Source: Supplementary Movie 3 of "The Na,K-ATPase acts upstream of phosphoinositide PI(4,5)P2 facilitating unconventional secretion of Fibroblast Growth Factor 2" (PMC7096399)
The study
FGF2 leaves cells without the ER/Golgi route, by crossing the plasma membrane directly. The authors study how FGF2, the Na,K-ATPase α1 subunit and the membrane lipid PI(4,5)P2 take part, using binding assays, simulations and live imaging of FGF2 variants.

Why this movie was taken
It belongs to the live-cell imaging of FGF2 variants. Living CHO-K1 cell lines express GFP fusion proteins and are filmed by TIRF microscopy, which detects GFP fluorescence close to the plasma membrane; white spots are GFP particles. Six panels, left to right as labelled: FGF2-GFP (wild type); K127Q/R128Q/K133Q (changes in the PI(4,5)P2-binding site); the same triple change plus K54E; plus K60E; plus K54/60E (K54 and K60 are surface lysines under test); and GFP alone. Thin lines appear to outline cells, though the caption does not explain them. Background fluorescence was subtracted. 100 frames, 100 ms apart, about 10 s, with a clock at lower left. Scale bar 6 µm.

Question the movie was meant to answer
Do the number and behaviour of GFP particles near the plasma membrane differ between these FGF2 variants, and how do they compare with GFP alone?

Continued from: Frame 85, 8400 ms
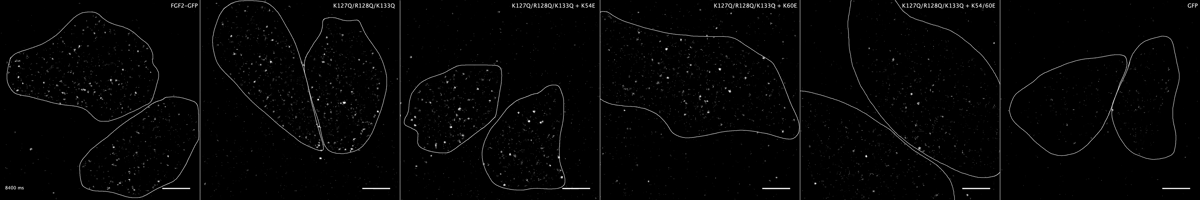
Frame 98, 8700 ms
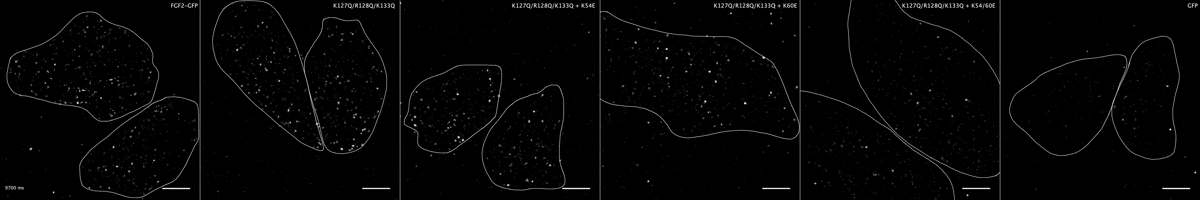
Triple-mutant FGF2 is still being captured and held at the membrane as the recording nears its end; the movie's clock now reads 9700 ms. In the right-hand cell, a site along its lower right edge and another at the base are occupied at every sampled moment from 8400 ms, about 1.3 s. A site above the base gains a bright particle by 9000 ms and is still in use 0.7 s later. The brightest signal at 8400 ms resolves into two neighbours and is gone by 9300 ms, as expected if a pair was released or bleached. A group at the left cell's tip flares at 9500 ms.

α1 contact through K54 and K60 remains a plausible anchor, though residual lipid binding, oligomers or FGF2 caught on the outer surface would also recur in place.

The double mutant shows several bright particles at 9300 ms, but few by the end. One of its upper-cell particles, in place since 7100 ms, blinks out for a single frame at 9200 ms and is back at the same site at 9300 ms, a hold that needs neither lysine. GFP alone stays sparse, with one bright particle at the final moment. The glass spot beside the wild-type cells persists too.

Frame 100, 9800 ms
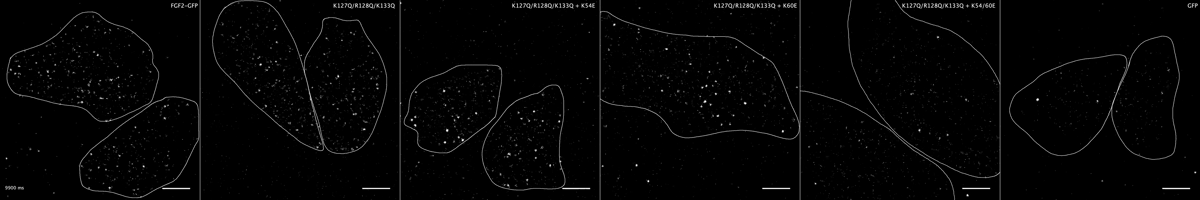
K60E FGF2 is still being recruited and held as the movie ends at 9900 ms on its clock. In the middle of this cell, at least four particles keep their sites over the last 200 ms, one brightening at the end, while two newcomers from 9800 ms stay. In the upper part, one of two held neighbours is lost in a single step. Several more particles light up only in the final frame, so their hold is unknown.

Over the last second, wild type and the triple mutant keep about 20 particles per 100 µm², 60 to 70% of their starting density. K54E (about 17) and K60E (about 12) keep roughly 40%. Glass spots beside those two variants have fallen to about a tenth, so cytosolic FGF2 probably replaces molecules that leave or bleach inside cells. The double mutant ends with about 6 per 100 µm² and GFP alone with about 3, although one upper-cell double-mutant particle stays throughout. GFP alone gains two bright particles only at the end.

Overall, FGF2 lacking both lysines is captured less often than FGF2 lacking either, consistent with K54 and K60 jointly supporting α1 binding. The movie does not show α1, and expression could contribute. Lasting glass spots still limit immobility as evidence, so expression-corrected particle counts and binding assays must decide.

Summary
FGF2 reaches the inner face of the plasma membrane from the cytosol. Earlier work indicates that it contacts the Na,K-ATPase α1 subunit, binds PI(4,5)P2, oligomerises and crosses. This movie samples only FGF2's presence near the membrane; neither α1 nor secretion is visible.

At 0 ms, wild-type FGF2, the triple mutant and both single-lysine variants form about 29 to 40 particles per 100 µm²; the double mutant forms about 17 and GFP alone about 12. All thin, fastest in the first 300 ms. Over the last second, wild type and triple mutant keep about 20 per 100 µm², K54E 17, K60E 12, the double mutant 6 and GFP 3. Spots on glass beside K54E and K60E fall by more than 80%, so inside these cells arrivals probably replace molecules that leave or bleach. In every FGF2 line, about half or more of the particles last one or two 100 ms frames, while others keep fixed sites for seconds: about 7 s at a K54E site, over 6 s at a triple-mutant and a K60E site, and about 5 s at a double-mutant site. Many sites dim and recover, so blinking or rebinding can mimic continuous holding.

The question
Largely, for these cells. Number: wild type, triple mutant, K54E and K60E are clearly denser than GFP alone, so weakening the lipid site, alone or with one lysine change, does not abolish recruitment. K54/60E has about half their density or less from the first frame and stays about twice as dense as GFP. Behaviour: 28 to 37% of particles last 0.5 s or longer in the first four lines, 18% in K54/60E and 11% with GFP. Sites held for 2 s or more number about 17 per 100 µm² in wild type, triple mutant and K54E, 11 in K60E, 3 in K54/60E and under 1 with GFP. This fits K54 and K60 jointly supporting capture by α1, which the movie does not show.

The limits are serious. There are one to two cells per line, expression is uncorrected, and faint or crowded particles make lifetimes approximate. Glass spots last as long as particles in cells. In the companion movie without the triple change, K54/60E is again about half as dense as either single variant, but GFP-alone cells begin denser than wild type (about 46 against 27 per 100 µm²), so raw counts depend strongly on the cell chosen. Published versions of this assay normalise to expression and area [PMC10945597]; such counts and binding assays are needed.

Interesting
1. Some sites stay fixed for seconds, usually within about 0.1 µm, as still as spots on glass, and a few occur even in K54/60E. A single PI(4,5)P2 (about 0.3 µm²/s, PMC9698391) or freely moving α1 would wander farther. They could be immobilised α1, anchored oligomers, or FGF2 captured outside or stuck to glass. I am confident that the sites persist, unsure why. Two-colour TIRF with labelled α1, α1 depletion and heparin washing would separate these.

2. The double mutant is sparse from the start rather than thinning in its own way: after the first 300 ms it falls by about 40%, as K54E and K60E do. Fewer arrivals, shorter holds or a smaller expressed pool could each lower its level. My confidence is high for the low density, low for the cause. Expression-matched cells, varied laser power and recovery after bleaching would test replacement directly.

3. K54E particles crowd the right-hand cell's centre, reaching half of its bright particles at 1700 ms and easing by 1900 ms; K60E particles form a central group at 9900 ms. This could reflect short-lived membrane patches favouring FGF2, local membrane-to-glass distance, or chance. My confidence is low. Spatial statistics against randomised positions, with a PI(4,5)P2 sensor and a membrane-depth marker, would help.

